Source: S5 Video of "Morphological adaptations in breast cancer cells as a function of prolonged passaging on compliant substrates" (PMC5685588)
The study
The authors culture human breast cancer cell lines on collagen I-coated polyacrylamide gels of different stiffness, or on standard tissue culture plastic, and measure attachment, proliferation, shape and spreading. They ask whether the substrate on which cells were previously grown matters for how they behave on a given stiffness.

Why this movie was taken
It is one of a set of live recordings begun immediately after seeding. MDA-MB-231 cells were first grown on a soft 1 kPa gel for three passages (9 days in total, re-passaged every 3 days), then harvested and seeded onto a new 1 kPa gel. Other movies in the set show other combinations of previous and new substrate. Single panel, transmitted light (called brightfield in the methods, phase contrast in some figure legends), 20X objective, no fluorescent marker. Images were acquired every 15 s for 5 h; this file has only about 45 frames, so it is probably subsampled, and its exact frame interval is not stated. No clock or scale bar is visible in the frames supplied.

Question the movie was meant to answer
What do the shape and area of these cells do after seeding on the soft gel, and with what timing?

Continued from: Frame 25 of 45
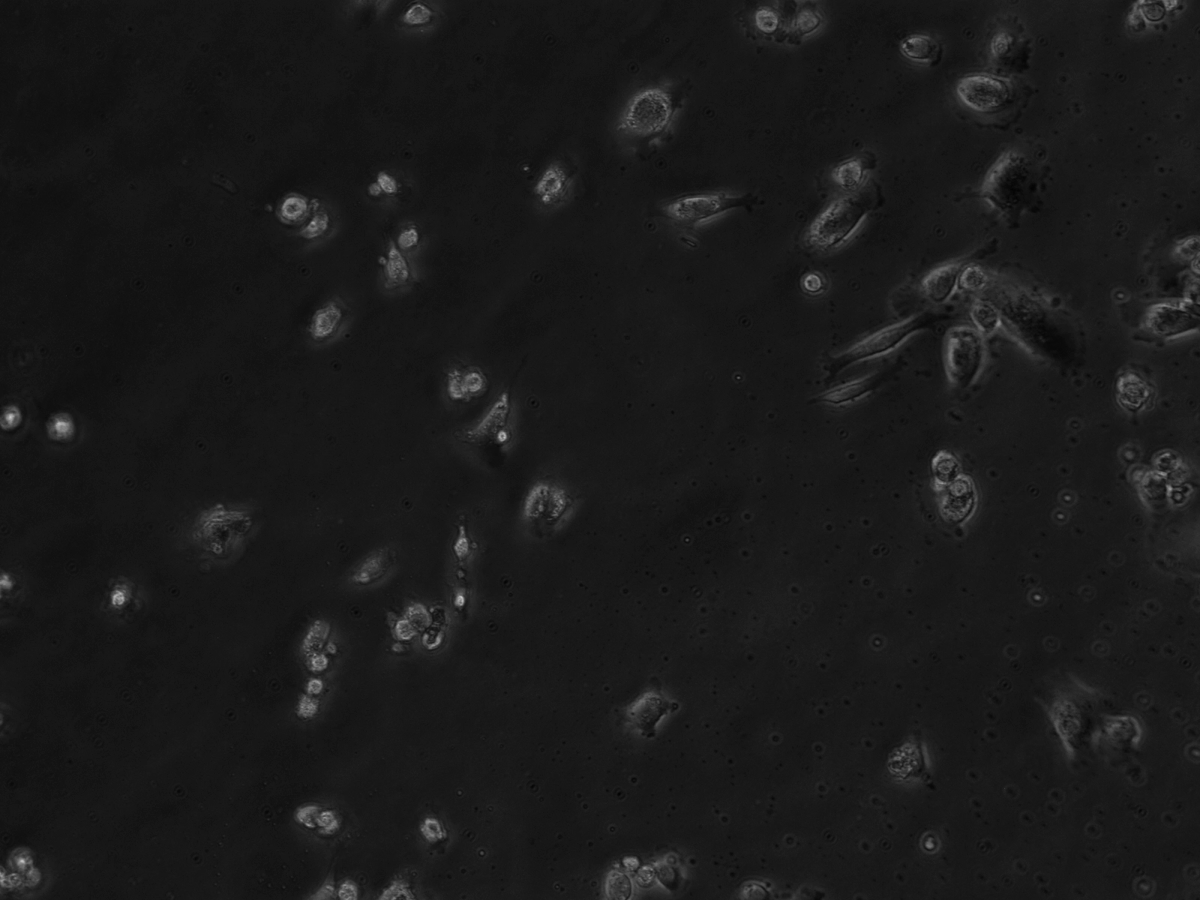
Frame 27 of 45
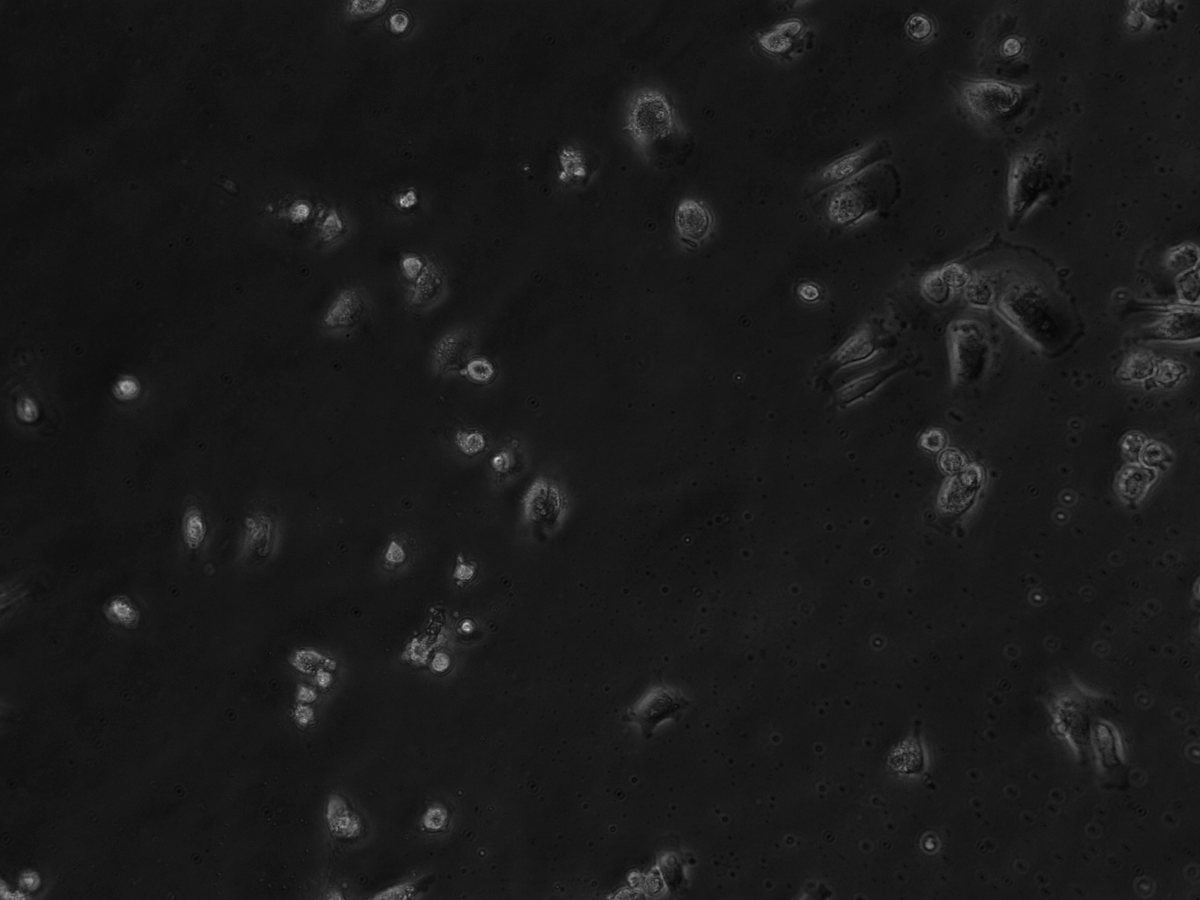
The cells remain out of step, and the right-of-centre group proves less stable than I suggested: its long spindle shortens within one frame and only partly re-lengthens, while the thin one beside it persists. Next to them, the large flat cell opens a broad, curved lamella that partly encircles its round neighbours. A similar fan appears on one cell of the pair above, as its partner narrows into a spindle. Probably branched actin is pushing out these wide fronts where adhesions hold, while myosin tension wins elsewhere.

In the upper centre, a tapered cell rounds in one frame and stays compact, and a lower-left spindle contracts as quickly. At the lower right, a compact cell does the reverse and elongates along its flat neighbour.

In the left of the field, one broad patch resolves into two elongated cells that move apart. With no rounded mitotic cell seen beforehand, separation of overlapping cells is likelier than division.

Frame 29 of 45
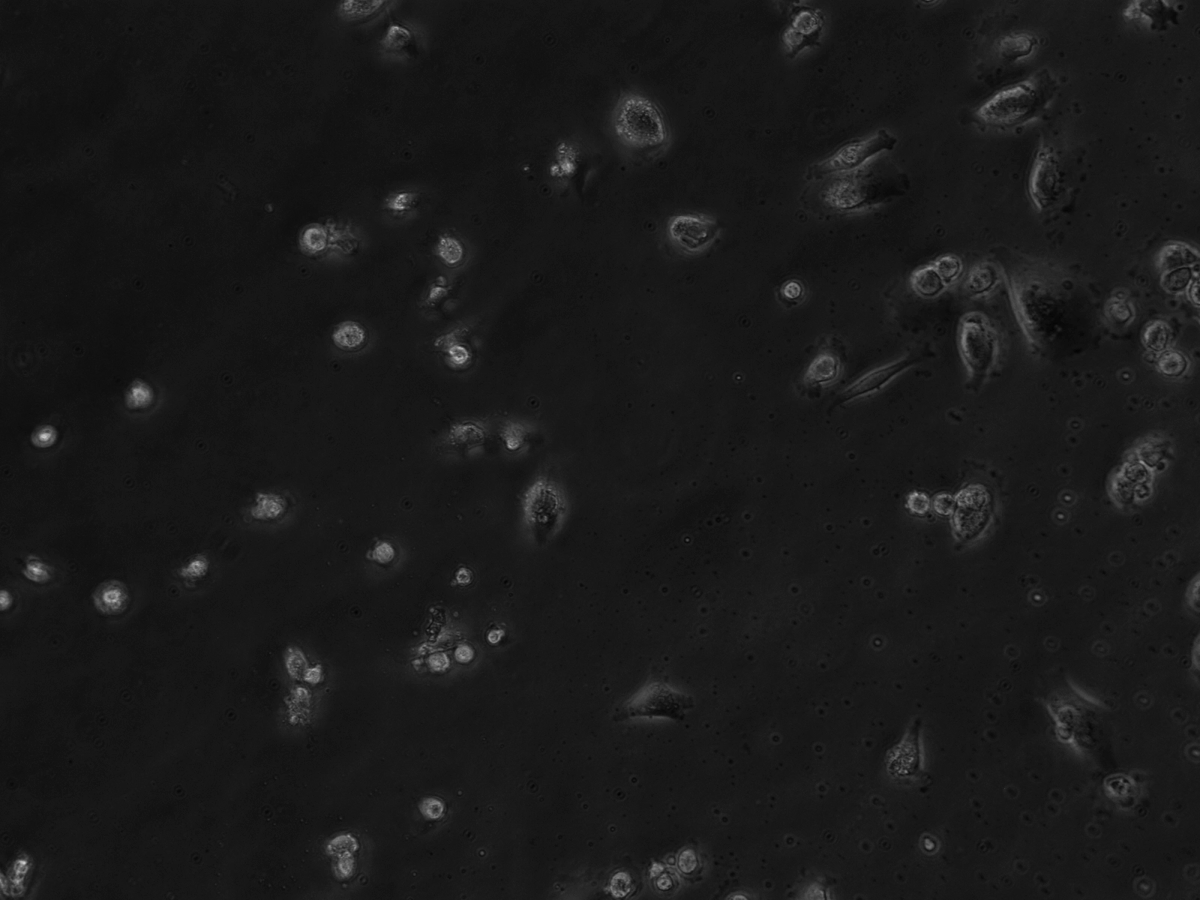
The cells keep exchanging spread and contracted states without the population as a whole contracting: the area covered by cells changes by only a few per cent over these frames. Right of centre, the large cell draws its lamella off the round neighbours it had encircled while the margin at its other end advances, then that new edge thins and breaks up. The fan on the pair above also shrinks, over two frames. Probably protrusion stalls and young adhesions yield on one side while actin pushes out on another.

Several whole cells do recoil. In the left of the field, the two recently separated elongated cells become compact in one step, farther apart. A flat cell above them rounds more gradually, and stretched cells at the right edge give way to a loose group of round bodies. At the lower right, the cell that had elongated along its flat neighbour rounds beyond it.

Some cells resist: the thin spindle persists while its partner rounds, and the lower-centre cell spreads into a low, broad triangle. Because neighbours differ and total area holds, local adhesion or cell state is a likelier cause than one field-wide disturbance.

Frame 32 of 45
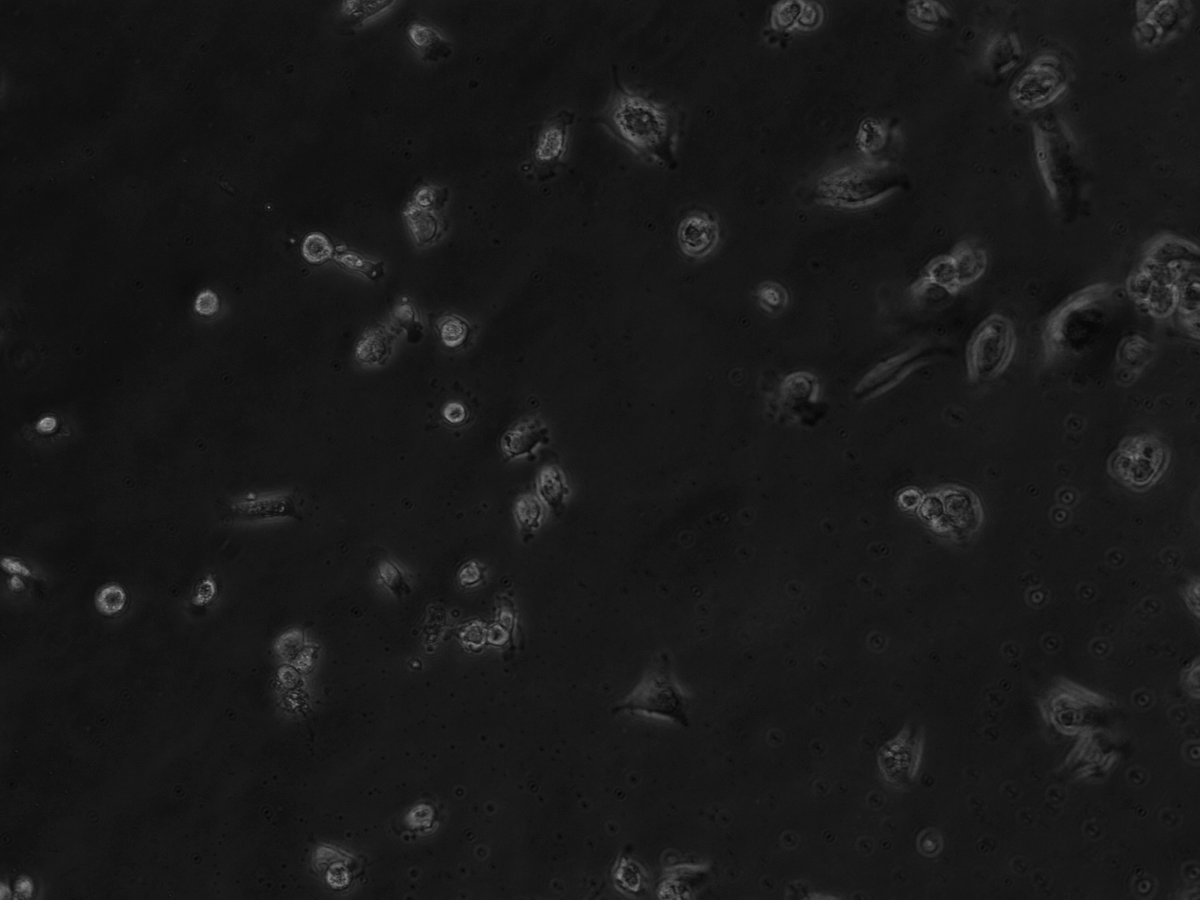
Several compact cells spread again while others round, a turnover between neighbours rather than a swing of the whole population. In the left of the field, a compact cell progressively flattens into a long, low sheet, while the rounded upper-centre cell sends out a thin process and then several points. Probably remaining or newly formed adhesions let actin push out again. The lower-centre cell keeps its wide base and raises a third corner, and the thin spindle persists. The focal plane shifts through this interval, so I cannot tell whether the large right-of-centre sheet really narrows.

Recoil continues beside this. Left of centre, two neighbours stretch over two frames, then contract and separate in one. The upper spindle of the right-of-centre pair also rounds in a single step, while its partner stays long.

Below the recoiling neighbours, one oval body shows a bright seam and parts into two cells. They are the two round neighbours of the central group that had flattened against each other many frames earlier, so this is separation of touching cells, not division.

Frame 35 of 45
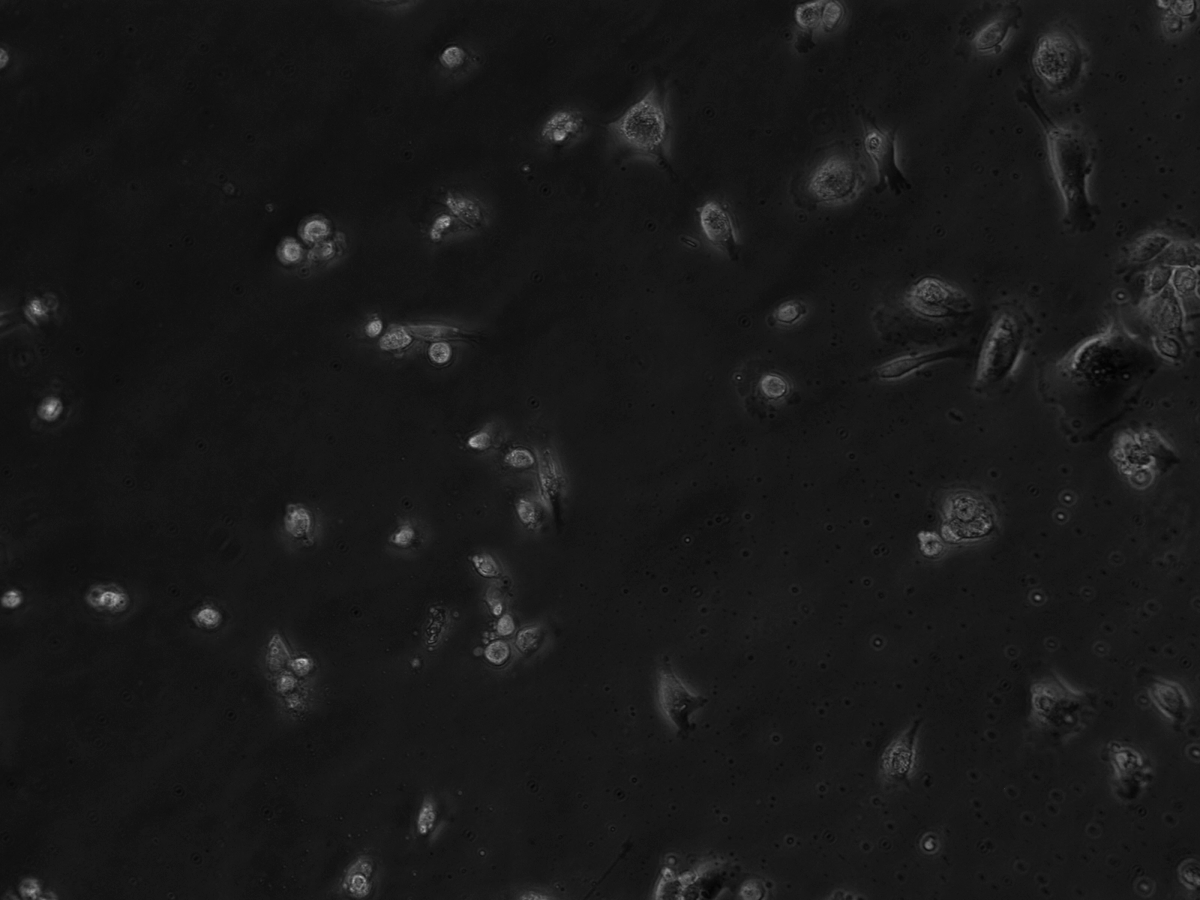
The cells again trade spreading for recoil, but now several build larger or longer protrusions. The large cell right of centre carries a very broad, thin lamella that widens over these frames. Of the pair above, the round cell spreads into a branched spindle as its long partner shortens behind a curved fan. Upper-centre and left-of-centre cells become spindles, as does one of the two neighbours that had just parted. Probably renewed adhesion gives actin traction at these edges.

Some cells recoil abruptly: the long, low cell on the left compacts in one frame and regains little length, while the lower-centre triangle loses its wide base and narrows.

In the upper left, a round cell reaches a pair whose spindle then rounds, making a compact trio. It had kept to one course for about ten frames without visible protrusions, so rolling or rounded, amoeboid-like crawling are both possible. In the lower left, a cell that had stayed single and smoothly round for several frames becomes two-lobed, with no neighbour arriving. Cytokinesis after mitotic rounding is the likeliest reading, although nuclei are not labelled.

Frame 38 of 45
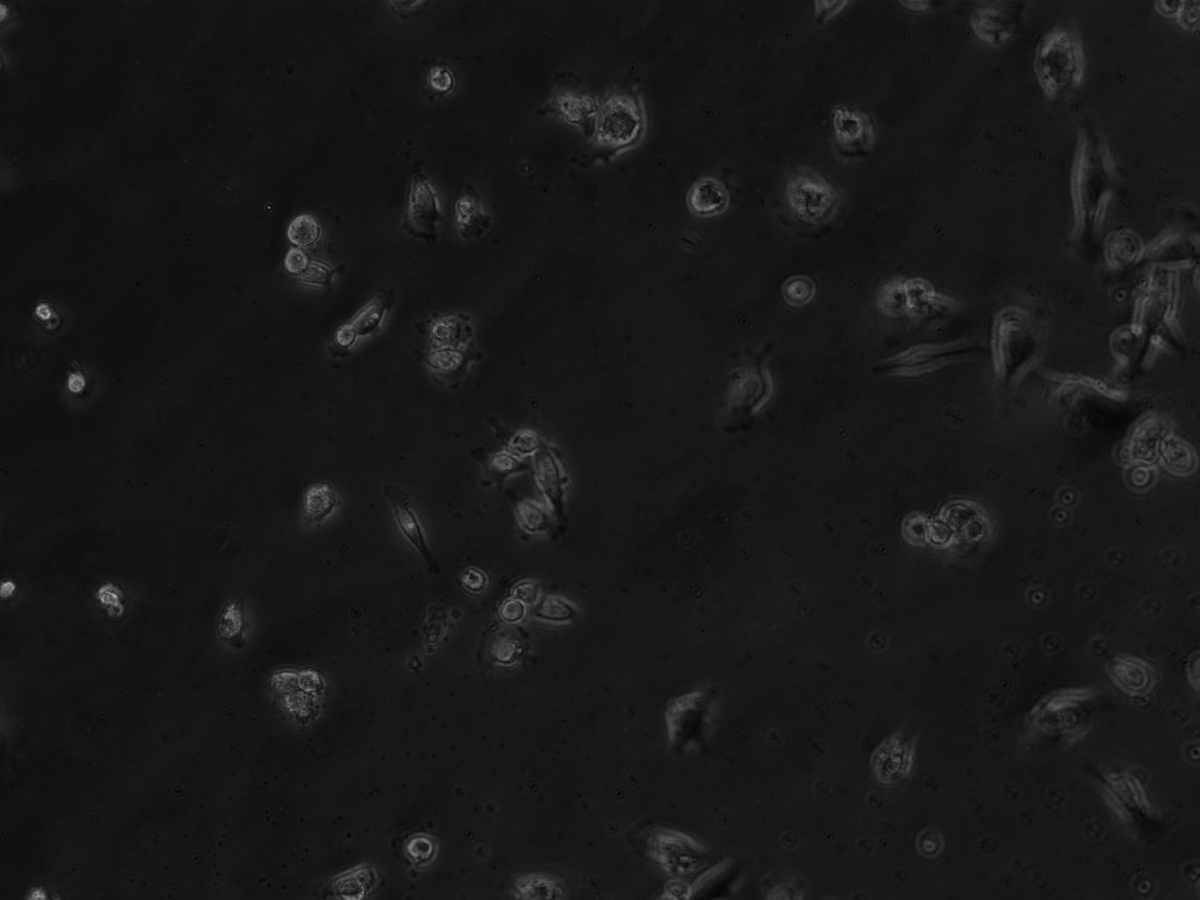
Several cells that had stayed compact now convert contact into spreading, and the largest lamella keeps widening. Left of centre, a small bright cell draws out progressively from both ends into a slim bipolar spindle, and in the central group two rounded cells put out ragged dark lamellae beside the elongated one. Probably their integrins have engaged enough collagen for actin to push out and hold these edges.

The spindle-bearing row above them contracts in one frame and by the next has parted into two pairs, which then re-spread, so these contacts are easily rearranged. Right of centre, the very broad lamella reaches its widest a frame before the end. In the last frame the focal plane shifts and only the thick cell body stays clear, so the apparent loss of this thin margin does not show collapse. The upper-centre spindle withdraws its points more gradually. The thin spindle persists.

The lower-left two-lobed cell shows two bodies for two frames, then looks compact with a small lobe, as if one body lay over the other. Probable cytokinesis is therefore still unconfirmed.

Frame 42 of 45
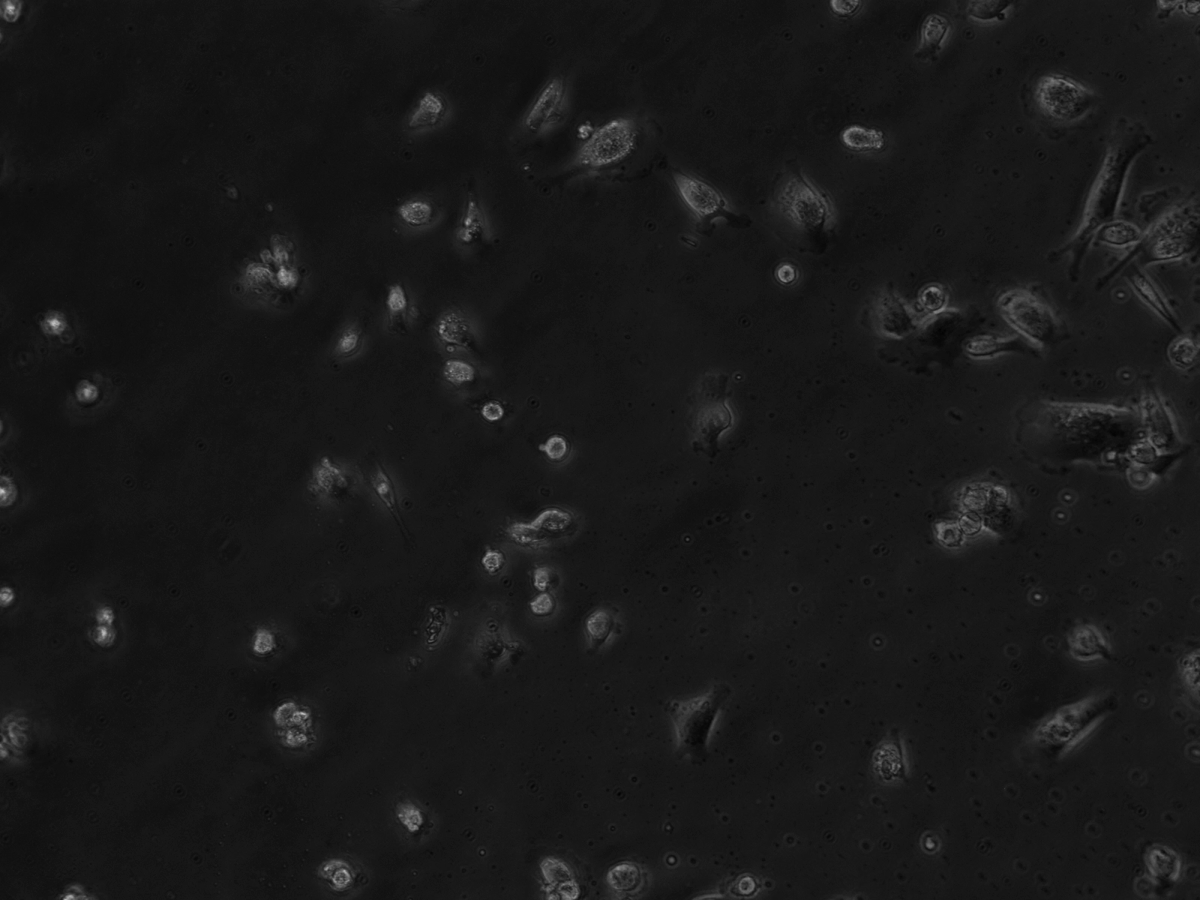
The cells keep breaking contacts and remodelling single shapes. When focus returns, the large right-of-centre cell is still a broad, dark sheet with its thin front near its earlier position and its thick rear edge drawn closer, so it probably stayed spread while its rear moved up.

The central group disperses in steps, first into two pairs, then further apart. One member stretches out alone for two frames, then compacts in one, as expected if tension outpulls few adhesions. A lower neighbour flattens until it is barely visible, leaving small dark bodies; extreme spreading or death could explain it. Left of centre, a stretched cell parts from its round partner, so these contacts resemble loose association more than stable cohesion.

In the upper centre, a large cell builds a triangular shape with a broad fan, then narrows to an oval with tapered ends, while a rounded neighbour puts out a forked process. The long-lived thin spindle draws in its outer end against its neighbour, to roughly 60% of its former length, so its polarity was durable but not permanent. In the lower left, the two-lobed cell parts into two smaller bodies that move together again, which strengthens the case for division.

Focus changes in the last step, so I discount much of the apparent shrinkage on the left.

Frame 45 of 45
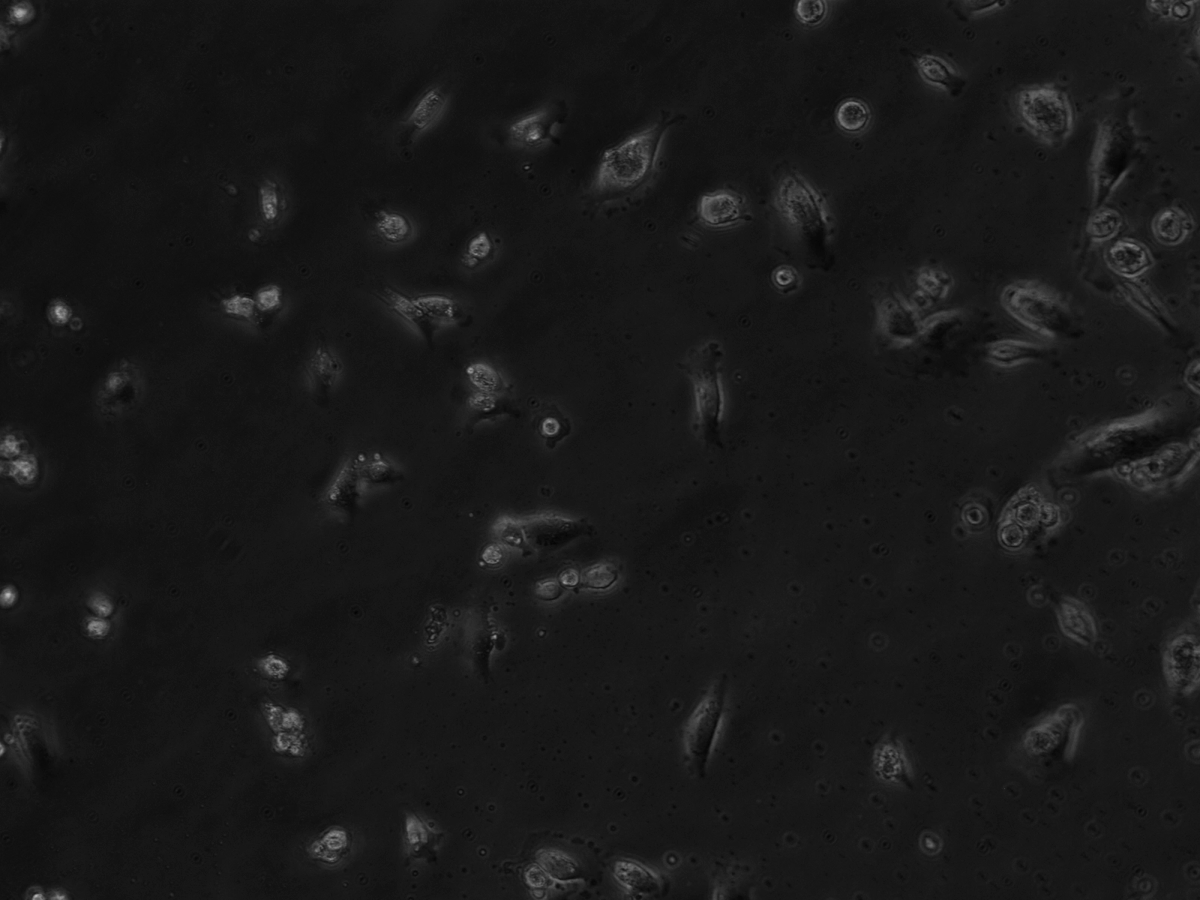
The cells end the movie still exchanging spread and contracted states, with more of them polarised than at seeding but no uniformly spread population. Left of centre, two separate cells elongate, meet and spread against each other, while a nearby cell stays round for two frames and then flattens. A rounded neighbour in the central group gains a broad, dark skirt, so spreading remains staggered even this late. Probably local integrin engagement still decides when actin can push out an edge.

Established shapes also narrow: the lower-centre triangle becomes a spindle over successive frames, and the large right-of-centre sheet draws into a long band. The slim bipolar spindle compacts in one frame, then re-spreads beside its partner. The thin right-of-centre spindle stays short against its neighbour to the end.

In the lower left, the two bodies that came from one round cell remain side by side, rounded and of similar size, as expected of daughters that have not yet spread. In the upper right, an oval cell becomes smoothly round and stays so; mitotic entry is possible, but no division follows before the end. These reversals fit short-lived adhesion, but this movie alone cannot assign that to stiffness or to prior culture.

